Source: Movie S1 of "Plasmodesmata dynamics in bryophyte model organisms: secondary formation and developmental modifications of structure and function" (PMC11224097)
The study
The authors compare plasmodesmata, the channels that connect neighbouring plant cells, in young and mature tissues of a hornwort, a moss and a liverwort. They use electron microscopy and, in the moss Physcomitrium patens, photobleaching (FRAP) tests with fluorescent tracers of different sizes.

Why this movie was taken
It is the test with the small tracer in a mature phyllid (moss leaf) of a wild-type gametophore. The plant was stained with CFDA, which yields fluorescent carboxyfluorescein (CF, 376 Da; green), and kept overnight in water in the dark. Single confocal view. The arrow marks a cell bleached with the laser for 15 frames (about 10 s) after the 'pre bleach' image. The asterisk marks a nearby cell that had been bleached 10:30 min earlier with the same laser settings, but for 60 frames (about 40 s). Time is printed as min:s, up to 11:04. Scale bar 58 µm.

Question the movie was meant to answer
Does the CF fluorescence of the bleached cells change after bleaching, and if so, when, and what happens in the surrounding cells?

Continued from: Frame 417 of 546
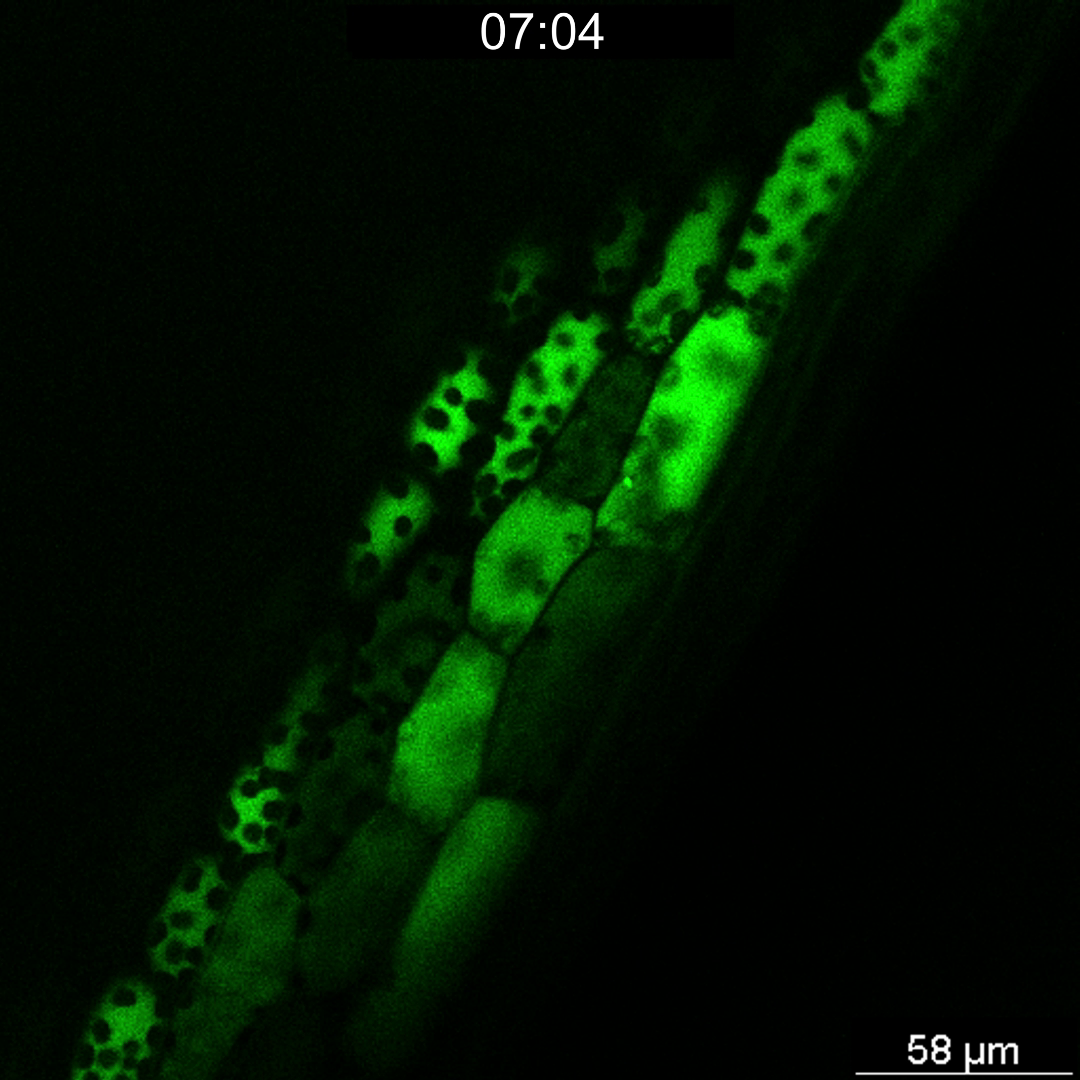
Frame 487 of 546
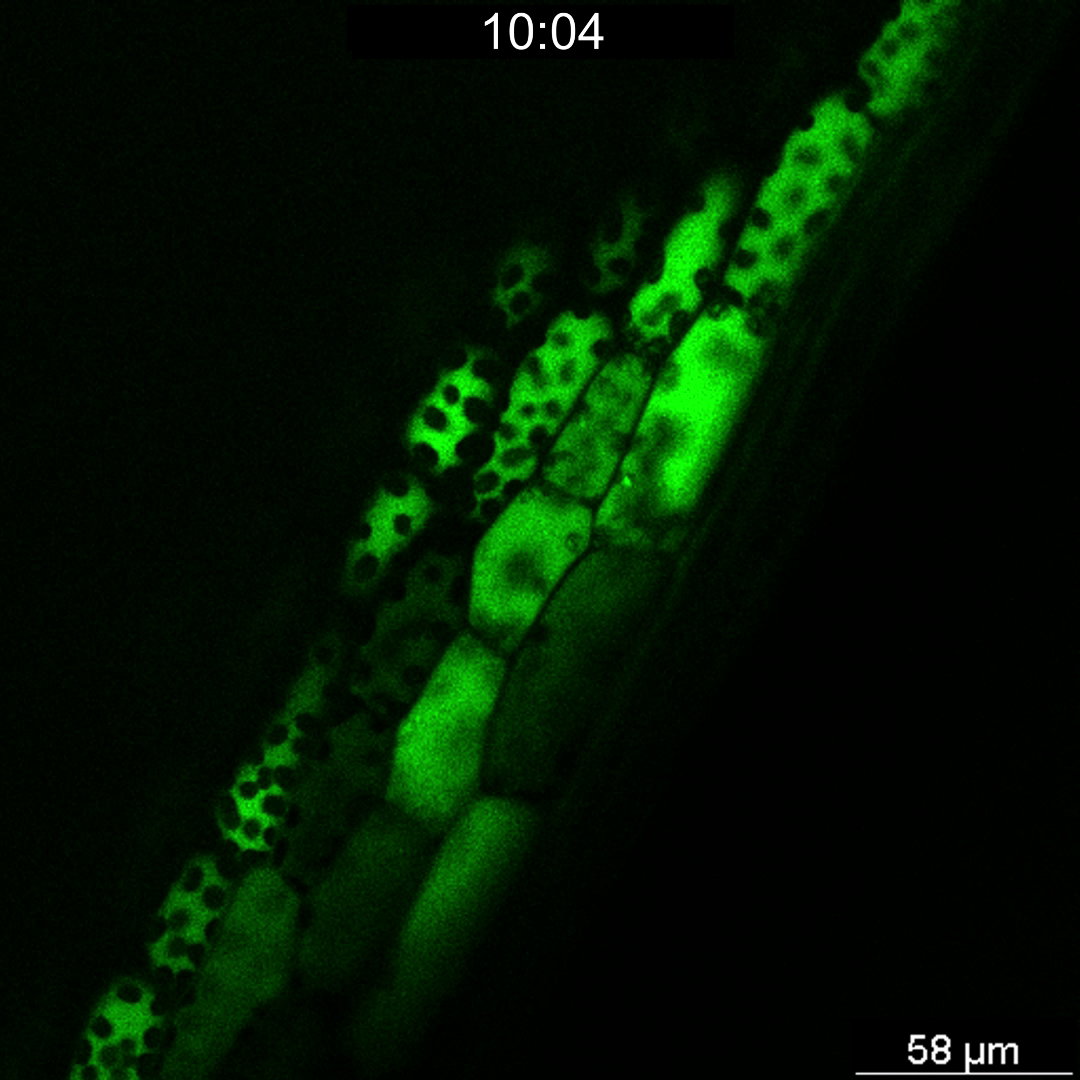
The arrowed cell is now refilling clearly: CF rises at each step from 07:04 to 10:04, so the late weak glow was the start of a sustained recovery. It gains most around 08:04 and by 10:04 has regained roughly four fifths of its own pre-bleach brightness, so a cell that took in almost nothing for six minutes then filled within about four. That sequence fits a temporary block, probably closed plasmodesmata, that has eased. It is still dimmer than the cells touching it, but it was dimmer than most of them before the bleach. Its interior is now patchy, with darker areas, perhaps chloroplasts or CF unevenly shared between cytoplasm and vacuole; this suggests it still has organised contents.

The intermediate cell stays low at 08:04 and then brightens again while the target goes on gaining, so its loss was brief and cannot account for all the refill unless it is itself resupplied. The inner lateral neighbour dims slightly. The bright outer lateral neighbour holds steady, though near-saturated signal could hide a drain. The end neighbour brightens by half and its interior pattern changes, so a local depth or pH change may contribute there. Most other chloroplast outlines stay put, arguing against a general focal shift.

The asterisked cell changes little now, having reached the intermediate cell's level, consistent with exchange nearing balance.

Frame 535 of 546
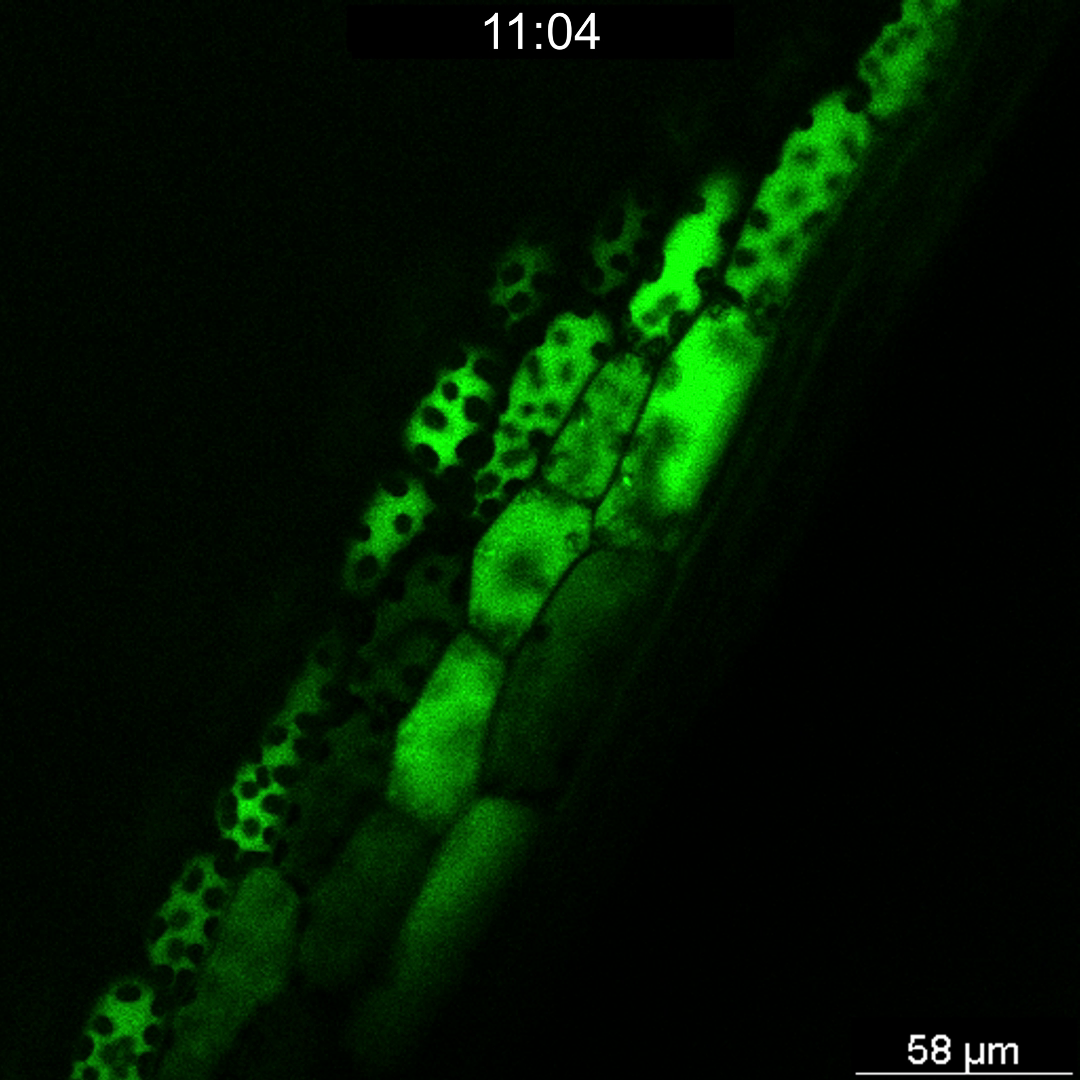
The arrowed cell goes on regaining CF more slowly: at 11:04 its interior is slightly brighter than at 10:04, still patchy, and back to roughly nine tenths of its own pre-bleach brightness. Refilling is therefore nearly complete 11 min after the bleach. The cells touching it are still brighter, but most were so before the bleach, so such steps need not mean that refill has failed. The asterisked cell, now about 21 min past its own bleach, roughly matches the intermediate cell, showing that a more heavily bleached cell can also refill.

The arrowed cell's end neighbour brightens sharply while its chloroplast outlines barely move, and the intermediate cell gains slightly, so neither shows net loss to the target in this last minute. They may be gaining CF from cells outside the optical section, or a pH or local depth change may be raising their signal.

Together, the two delayed recoveries suggest that mature cells can still exchange CF, probably through plasmodesmata that closed after the laser dose and reopened. Closure itself is not seen, and the intermediate cell is only a candidate donor, so vacuolar release or recovery from injury could also have set the delay.

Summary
In this mature phyllid, CF is held inside cells by their membranes, much of it probably in vacuoles, and can pass between cells mainly through plasmodesmata. Before bleaching, neighbours hold unequal CF and the asterisked cell is nearly dark. The bleach removes well over nine tenths of the arrowed cell's CF (00:00). At once the intermediate cell, which touches both bleached cells, loses a third of its signal and the end neighbour brightens. The intermediate cell regains about half its loss within a minute, without a lag. The asterisked cell stays flat until 01:04, glows weakly at 02:04 (about 12.5 min after its own bleach), is bright by 07:04 and then slows. The arrowed cell gains a faint haze in two minutes, stays flat until 06:04, then refills to roughly nine tenths of its own earlier brightness by 11:04. Freely open channels should let CF in fastest at first, so these delays suggest a temporary block, probably plasmodesmata that closed after the laser dose and reopened. Closure itself is not seen.

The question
The movie clearly shows that both bleached cells recover, after a delay. The arrowed cell is dark at 00:00 and only hazy at 02:04 (frames 63, 245), weakly refilled at 07:04 (frame 417) and nearly back to its own level at 11:04 (frame 535). The asterisked cell starts between 01:04 and 02:04, and its longer bleach has the longer delay. What the surroundings do is answered only partly. The intermediate cell dims by nearly a tenth just as the arrowed cell starts to fill, making it the best candidate donor, but it later regains signal. The inner lateral neighbour dims throughout; the outer lateral and end neighbours finish brighter. The cell flanking the asterisked one dims as that cell fills, but half of its loss came before. From 03:04 the total signal in view rises by about a fifth while dim cells stay constant, so CF from outside the section, pH or depth also contributes. Two cells, without an unbleached control, cannot establish the mechanism.

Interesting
First, the asterisked cell ends much brighter than the flanking cell, matching only the intermediate one. CF may enter mainly along the cell file, or accumulate in the vacuole. I am sure of the pattern, unsure of the cause. Bleaching single neighbours in turn, with z-stacks, would test the route.

Second, the flanking cell dims from the start while the outer lateral neighbour, end to end with it, brightens; within that neighbour, the end nearest the flanking cell dims by nearly half as the rest brightens. CF ending up in an already brighter cell would need vacuolar uptake (anion transporters pump CF into onion vacuoles, PMC6963288) or flow, although pH or depth could mimic it. Confidence is low for the cause; ratiometric pH imaging and z-stacks would separate these.

Third, the intermediate cell recovers at once while the arrowed cell waits six minutes. If its recovery came through plasmodesmata, the block would be confined to the heavily bleached cell; mixing from unbleached depths would explain it without any transfer. A pressure difference could provide such a fast block: 200 kPa between tobacco trichome cells halves plasmodesmal transport instantly (PMC6687729). Here the walls do not clearly move, so turgor loss is unproven. Partial bleaching, graded laser doses, callose and membrane markers and mild osmotic treatment would test it.

